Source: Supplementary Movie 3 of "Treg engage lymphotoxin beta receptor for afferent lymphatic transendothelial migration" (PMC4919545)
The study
The authors test whether lymphotoxin (LT) on mouse regulatory T cells (Treg) plays a part in their movement through tissue and into lymphatic vessels. They use Treg lacking LT alpha (Lta-/-) and a decoy receptor, LTβRIg, that blocks binding to the LT beta receptor.

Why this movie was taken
It is the control-antibody (MOPC21) condition for Lta-/- natural Treg, to be compared with LTβRIg-treated Lta-/- Treg; wild-type Treg were filmed in other movies. Alexa 488 anti-LYVE-1 was injected into the ear of a C57BL/6 mouse to mark lymphatic vessels (green). Six hours later, eFluor 670-labelled Treg, pretreated with MOPC21 and washed, were injected (presumably the cyan; the frames carry no colour key). Four hours later the ear was removed and imaged at 37 °C by confocal microscope, 20x water objective. Z-stacks 18–24 µm deep (3 µm steps) were taken once per minute for 30 min; the file has 30 frames. Single panel, no clock. Scale bar 32 µm.

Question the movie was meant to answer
How do control-treated Lta-/- Treg move in ear tissue near lymphatic vessels, in distance and speed?

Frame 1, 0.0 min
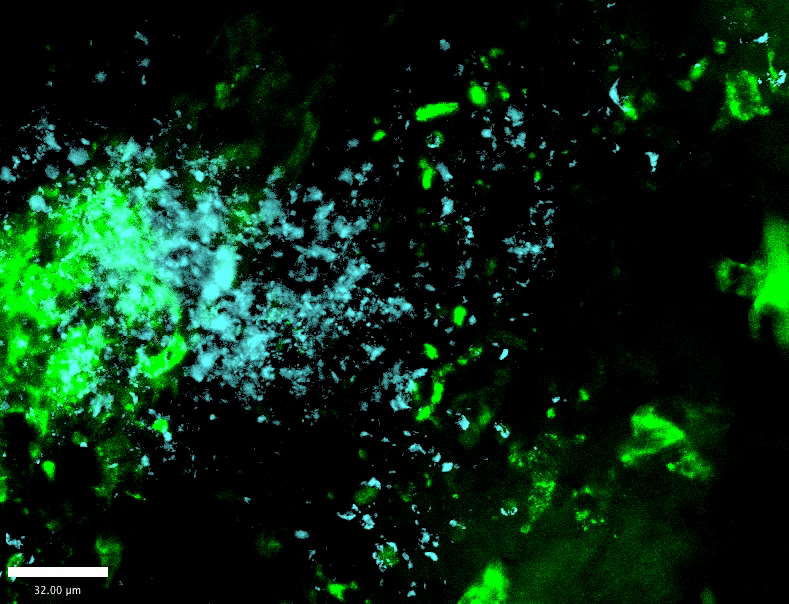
Transferred regulatory T cells are sitting in ear dermis four hours after injection, at the stage when they would crawl through the interstitium and enter initial lymphatics to travel toward the draining node. In other work, T cells do this by amoeboid crawling guided by chemokines such as CCL21 from lymphatic endothelium, then squeeze between the endothelial cells. The study asks whether lymphotoxin on the Treg, signalling to LTβ receptor, adds to this. These Treg lack LT alpha, so they cannot make surface LTα1β2, and MOPC21 should block nothing. They therefore give the baseline for asking whether LTβRIg does anything when its main ligand is missing; it could still bind LIGHT.

At this moment the eFluor 670 label is packed into a mass beside and overlapping a broad LYVE-1-rich region, probably lymphatic vessel, with scattered label farther out. The crowding probably reflects the injection deposit, though gathering at the vessel is possible. Overlap in a projected stack cannot show that cells are inside. A few labelled bodies are rounded and cell-sized, but many pieces are smaller than a lymphocyte, perhaps partly captured cells or debris. Isolated LYVE-1 bodies may be dermal macrophages, which also carry LYVE-1. Motility cannot be judged yet.

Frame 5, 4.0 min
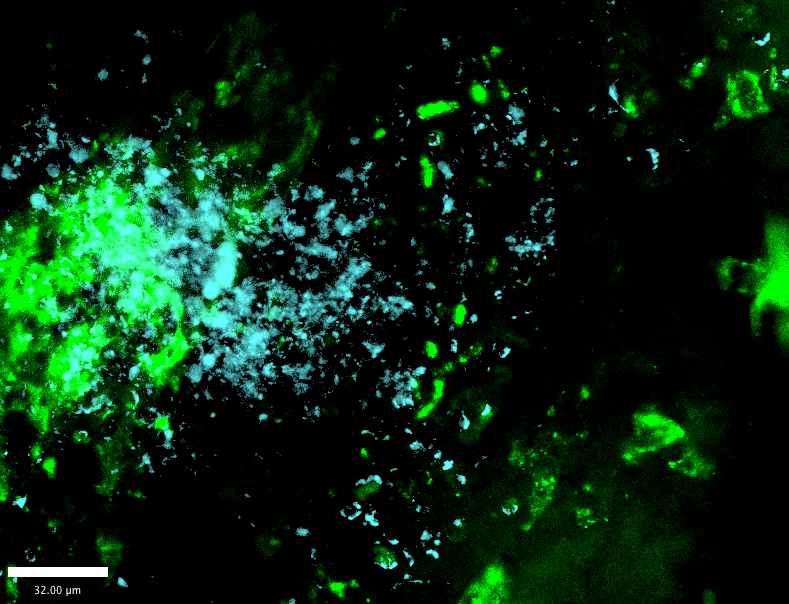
Most of the transferred Treg population is not migrating over these four minutes, but a few labelled objects outside the deposit are. The dense mass keeps its outline and internal pattern beside the LYVE-1-rich region, with its bright elongated body and marginal rounded cells in place once a slow shared drift is allowed for. T cells in steady-state skin average 4–5 µm/min in other work [PMC8161367], so this favours a settled injection deposit over active gathering at the vessel, though pausing cells are not excluded.

Near the scale bar, one compact, tapered object about 5 µm long travels about 12 µm toward the LYVE-1-rich side, roughly 3 µm/min while changing shape, as an amoeboid cell would. Below the deposit, another moves about 8 µm past a weakly LYVE-1-positive patch. Both are probably live Treg or leukocytes carrying Treg dye. Elsewhere small pieces become crescents or rings; cells probing locally and changes of focus are both possible. No entry into a lymphatic is visible, and the arrest of the mass cannot be attributed to LT alpha loss without the wild-type comparison.

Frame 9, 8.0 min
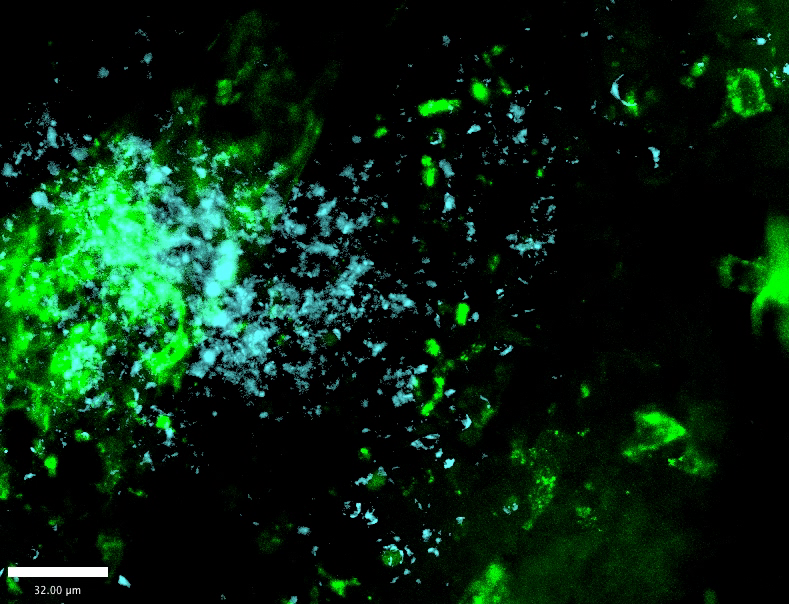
The Treg in the main mass are still not migrating after eight minutes: the bright elongated body, marginal rounded cells and the label between them hold their places against LYVE-1 structures, apart from a slow shared drift. This strengthens the reading of a settled deposit, probably with many arrested or damaged cells, although crawling in depth would be hidden.

Outside it, a few cells do crawl. Beside a chain of LYVE-1-positive bodies at the deposit's outer edge, one compact labelled object covers about 16 µm in these four minutes, near 4 µm/min, which is within reach of the 4–5 µm/min average for T cells in steady-state skin [PMC8161367]. The object near the scale bar goes on for another 8 µm, then slows by eight minutes.

Below the deposit, a rounded, weakly LYVE-1-positive body about 7–8 µm wide stays put while the label on its rim swings from its lower side, past one flank, to the top. The cell may be rotating with dye on its surface; dye moving around a phagocyte, or a Treg crawling over it, also fits. Near the far upper edge, a labelled crescent stays attached beside its LYVE-1-positive neighbour. No lymphatic entry is visible.

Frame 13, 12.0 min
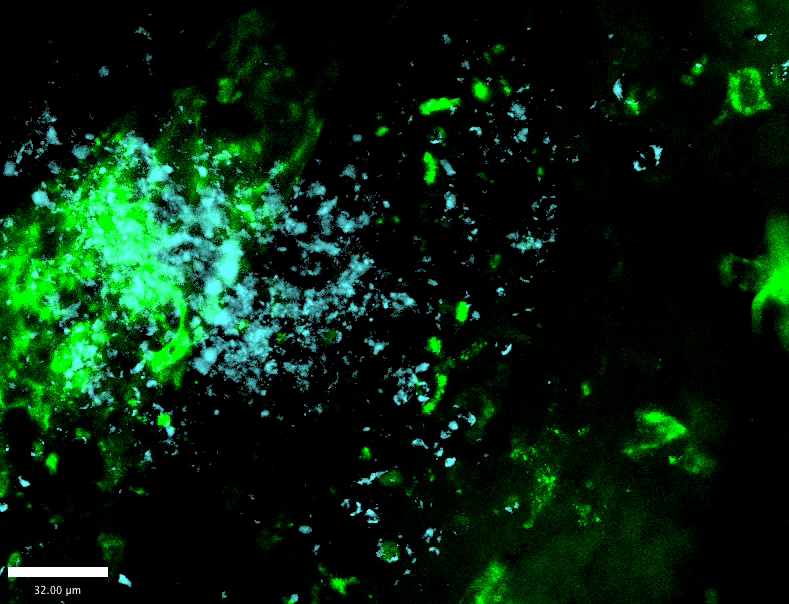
The main Treg deposit remains arrested at twelve minutes: its elongated body and marginal rounded cells keep their positions relative to the LYVE-1 structures. The crawling object beside the chain of LYVE-1 bodies continues for about 11 µm more, slowing to near 1–2 µm/min around ten minutes and then taking a 5 µm step, the stop-and-go pattern of a searching T cell. The one near the scale bar now stays within about 3 µm, so it has paused rather than left.

In the open dermis, on the far side from the deposit, a labelled piece about 7 µm long is fixed in place. A second one becomes visible beside it at about nine minutes as a 4–5 µm crescent and shifts by less than 4 µm. By twelve minutes it has a separate sliver curving with it around an unlabelled centre, so both may be dye at the edge of one leukocyte. It could be a Treg, or a LYVE-1-negative phagocyte carrying Treg fragments. Nearby, the earlier thin crescent is shorter without leaving its LYVE-1-positive neighbour.

Below the deposit, the rim label on the rounded, weakly LYVE-1-positive body swings on from its top to one side, again without the body travelling. No lymphatic entry is visible.

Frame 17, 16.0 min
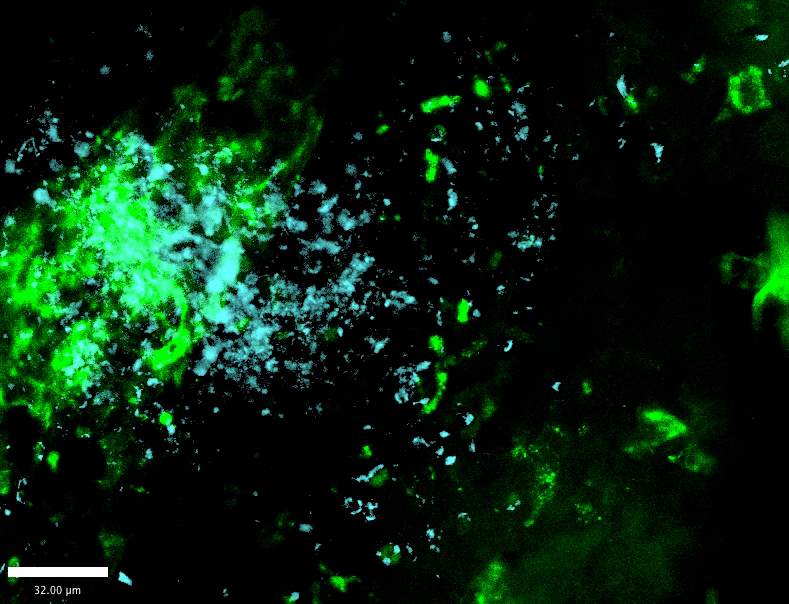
The main Treg deposit stays arrested through sixteen minutes, its elongated bright body and rounded marginal cells still fixed against the LYVE-1-rich region, so the bulk contributes almost no displacement.

In the open dermis, the mobile object beside the fixed labelled piece starts to crawl. It rounds up to about 3 µm at thirteen to fourteen minutes, comes right up against the fixed piece, then turns away; from thirteen to sixteen minutes it takes three steps of about 5 µm and ends about 12 µm from where it began. The fixed piece does not move or fade while this happens, so neither drift nor a change of focus explains the travel. Speed and turning are those of a migrating leukocyte, probably a Treg, though a host cell carrying Treg dye would look the same.

Beside the chain of LYVE-1 bodies, the other crawler covers about 10 µm more, rounding the lower side of a weakly LYVE-1-positive body. Near the far upper edge, the label that had shortened stretches again toward its LYVE-1-positive neighbour without leaving it. No lymphatic entry is visible.

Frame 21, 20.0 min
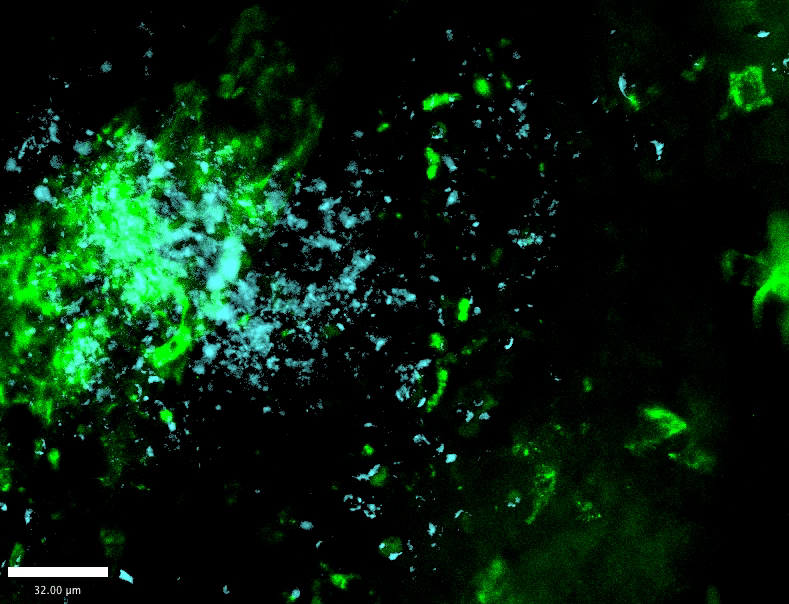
The main Treg deposit remains arrested at twenty minutes: its elongated body, marginal rounded cells and internal pattern hold their places against the LYVE-1-rich region, apart from the slow drift shared by the whole field. It looks increasingly like a persistent deposit rather than a crowd of pausing cells.

In the open dermis, the object that had crawled away from the fixed piece thins to a faint arc at seventeen minutes and is lost by eighteen. The fixed labelled piece and the LYVE-1-positive neighbour both stay clear, so a whole-field focus change is unlikely; the crawling object probably moved or turned in depth, or its dye fell below the display threshold.

Other crawling continues. The cell rounding the weakly LYVE-1-positive body moves about 10 µm along its other side. The one near the scale bar leaves the site where it had paused and goes back about 9 µm the way it came, so its earlier approach to the LYVE-1-rich side was not lasting. Below the deposit, two patches of label on the rounded, weakly LYVE-1-positive body keep shifting along its rim, one forming a cap on its lower side at twenty minutes. No lymphatic entry is visible.

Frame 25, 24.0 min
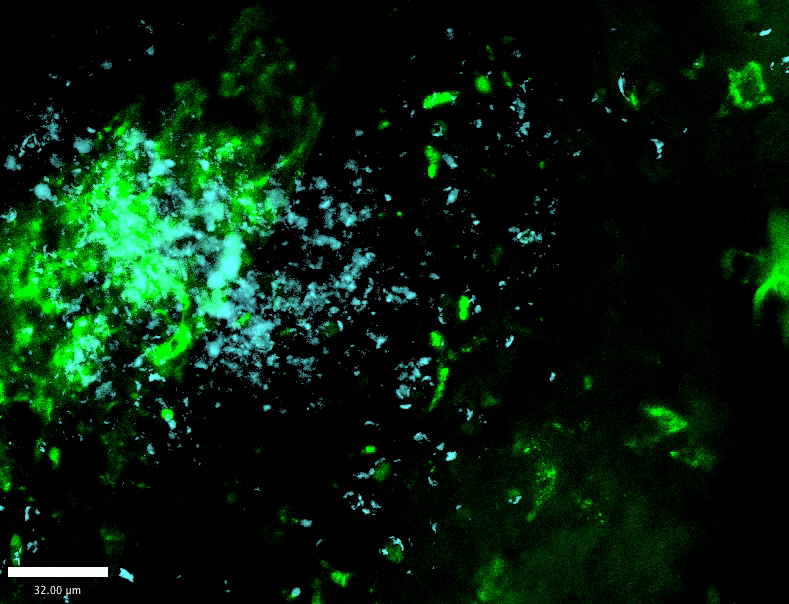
The main Treg deposit stays arrested through twenty-four minutes, its elongated body, marginal rounded cells and internal pattern still in place against the LYVE-1-rich region, with no outflow or lymphatic entry visible.

Below the deposit, the rounded, weakly LYVE-1-positive body seems to be turning as a unit. The patch that capped its lower side passes its flank and reaches its upper edge, while a second, smaller patch stays roughly on the opposite side; the body itself stays in place. Two patches keeping apart fit a rotating cell with eFluor 670 material on or just under its surface better than one Treg crawling over it. At 7–8 µm wide it is no larger than a lymphocyte, so it may be a small phagocyte, or a Treg that also carries some anti-LYVE-1 signal.

Nearby, a labelled object that was only scattered specks becomes compact at about twenty-two to twenty-three minutes and moves about 6 µm. In the open dermis, label reappears from twenty-one minutes close to where the crawling object was lost and shifts by 3–4 µm per minute before fragmenting, so the same cell may have returned to view. Closer to the deposit, an elongated LYVE-1-positive cell, probably a macrophage, becomes straighter and more tapered without leaving its site.

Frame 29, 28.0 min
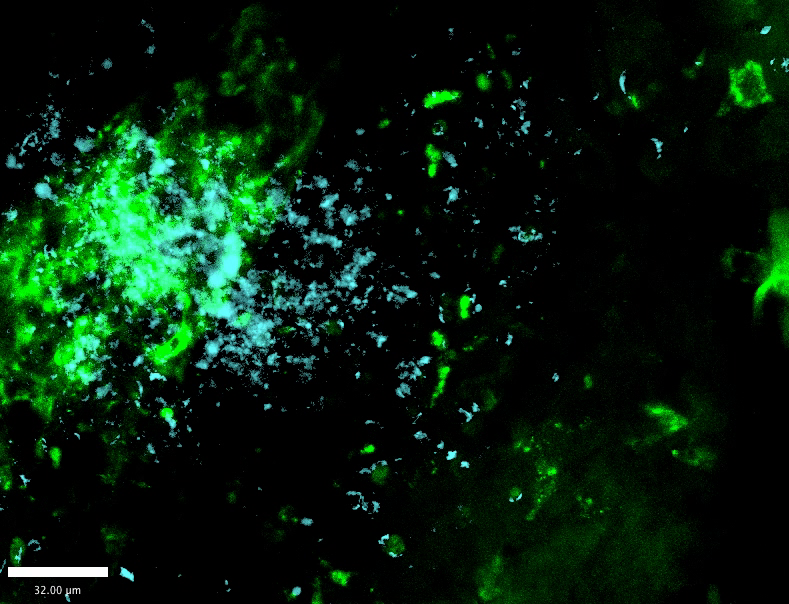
The main Treg deposit has stayed arrested for almost the whole recording: at twenty-eight minutes its elongated body, marginal rounded cells and internal pattern still sit where they did against the LYVE-1-rich region. No cell can be seen leaving it or entering a lymphatic, though movement in depth would be hidden.

The sparse cells are more active. Below the deposit, the object that had just become compact crawls about 12 µm in these four minutes, one step being near 6 µm, then stops close to a fixed labelled body, as a T cell pausing at a contact might. Beside the chain of LYVE-1 bodies, a mobile labelled piece moves about 3–4 µm in the last minute to lie against a fixed one, so the two briefly look like a single larger, branched piece. On the rounded, weakly LYVE-1-positive body, the upper patch moves on to one side while the other passes its lower edge, as expected if the cell keeps turning. The fixed piece in the open dermis holds its site.

Any baseline speed here therefore mixes a few crawlers at about 3 µm/min with label that only turns or changes shape, and depends on which objects are counted. Whether LT alpha loss, cell damage or the injection itself causes the arrest of the mass needs the wild-type and LTβRIg movies.

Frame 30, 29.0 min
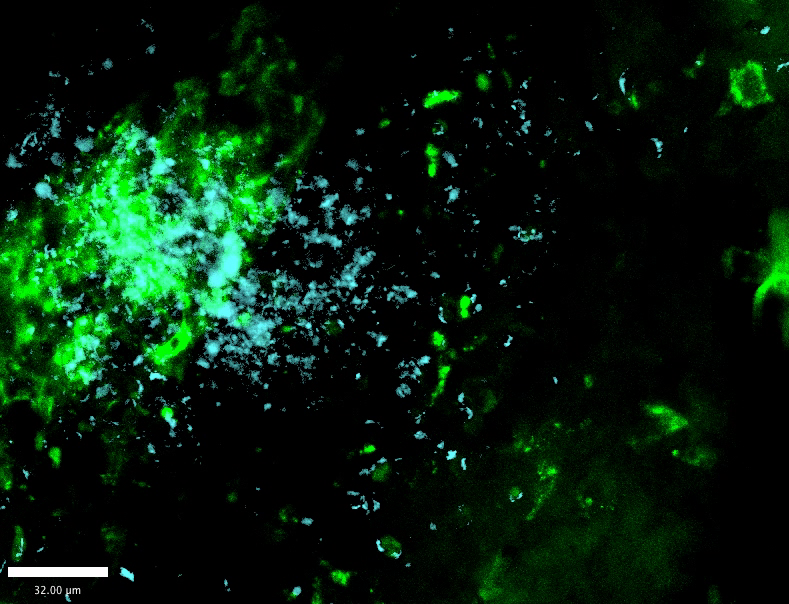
The main Treg deposit ends the recording as arrested as it began: over the last minute its elongated body, marginal rounded cells and internal pattern keep their places against the LYVE-1-rich region, and no cell leaves or enters a lymphatic.

Beside the chain of LYVE-1 bodies, the mobile labelled piece that lay against a fixed one has moved about 6 µm to its other side. The branched outline is gone because the two have separated; the fixed piece stays. This is crawling past a neighbour, probably by a small motile cell, rather than a protrusion pulled back. The crawler below the deposit stays beside the fixed labelled body it had reached. On the rounded, weakly LYVE-1-positive body, both patches shift a little further round the rim while the body lengthens slightly, so its turning continues. Near the scale bar, another weakly LYVE-1-positive body looks narrower, with label lying along it, as a phagocyte changing shape around eFluor 670 material might.

Over 29 minutes, then, this field holds two populations of label: a large deposit that does not migrate, and a few sparse objects that crawl several µm per minute in short, turning runs. It alone cannot assign the arrest of the deposit to missing LT alpha.

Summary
Treg delivered to the dermis must crawl through the interstitium and squeeze between lymphatic endothelial cells to leave by the vessels. In this control, most label from Treg lacking LT alpha did neither. From 0 to 29 min the eFluor 670 mass stayed beside and over a broad LYVE-1-rich region, probably lymphatic vessel, with its internal pattern fixed once a steady shared drift of about 4.4 µm is removed. Its labelled area shrank gradually, most at the outer side, and about a third of the labelled area of the field was lost. Bleaching or a changing focal plane explains this better than outflow, since no cells were seen streaming away.

A few small objects outside the mass did crawl. One beside a chain of LYVE-1 bodies ended about 26 µm from its start by 22 min. One near the scale bar advanced about 20 µm in 7 min, paused, then went back. One in open dermis covered about 12 µm from 13 to 16 min before fading from view, next to a labelled piece that never moved. One below the deposit moved about 16 µm from 22 to 27 min. On a rounded, weakly LYVE-1-positive body, label instead circled the rim while the body stayed in place.

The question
Partly answered. The bulk shows no measurable travel, and no lymphatic entry is visible, though movement in depth is hidden. The crawlers that could be followed averaged about 2–3 µm/min, pauses included, with bursts of 4–6 µm/min; T cells in steady-state skin average 4–5 µm/min in other work [PMC8161367]. These are hand-picked cases, so they are not a population mean, and many labelled pieces are smaller than lymphocytes, so some may be host cells carrying dye. Uncorrected drift would add roughly 0.15 µm/min. In the LTβRIg-treated Lta-/- movie the main deposit is also fixed and some sparse label also crawls, so a fixed deposit is not special to MOPC21. The wild-type MOPC21 movie shows rounder, more cell-like label along a LYVE-1 vessel, with some cells shifting, but at a different scale. One field per condition cannot show whether missing LT alpha causes the arrest, or whether LTβRIg changes speed.

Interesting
First, on the rounded body below the deposit, label went right round the rim once between about 2 and 12 min, and from 16 to 29 min two patches, mostly far apart, moved in the same sense through most of another turn, about 20° per minute. A cell rotating in place fits this better than one Treg crawling over it; I am moderately confident. At 7–8 µm it is lymphocyte-sized, so macrophage identity is unproved. Macrophage markers, a membrane dye and a viability dye at higher time and z-resolution would separate the cases.

Second, crawling pieces of 3–5 µm sometimes split into slivers around an unlabelled centre. The dye may mark only part of a larger leukocyte; confidence is low to moderate. A second, whole-cell label would test it.

Third, an elongated LYVE-1-positive cell near the deposit becomes straighter and more tapered by 24 min. A macrophage reacting to injected cells is plausible; confidence is low to moderate. Compare vehicle, dead-cell and live-Treg injections, checking macrophage markers, since anti-LYVE-1 binding might itself matter.

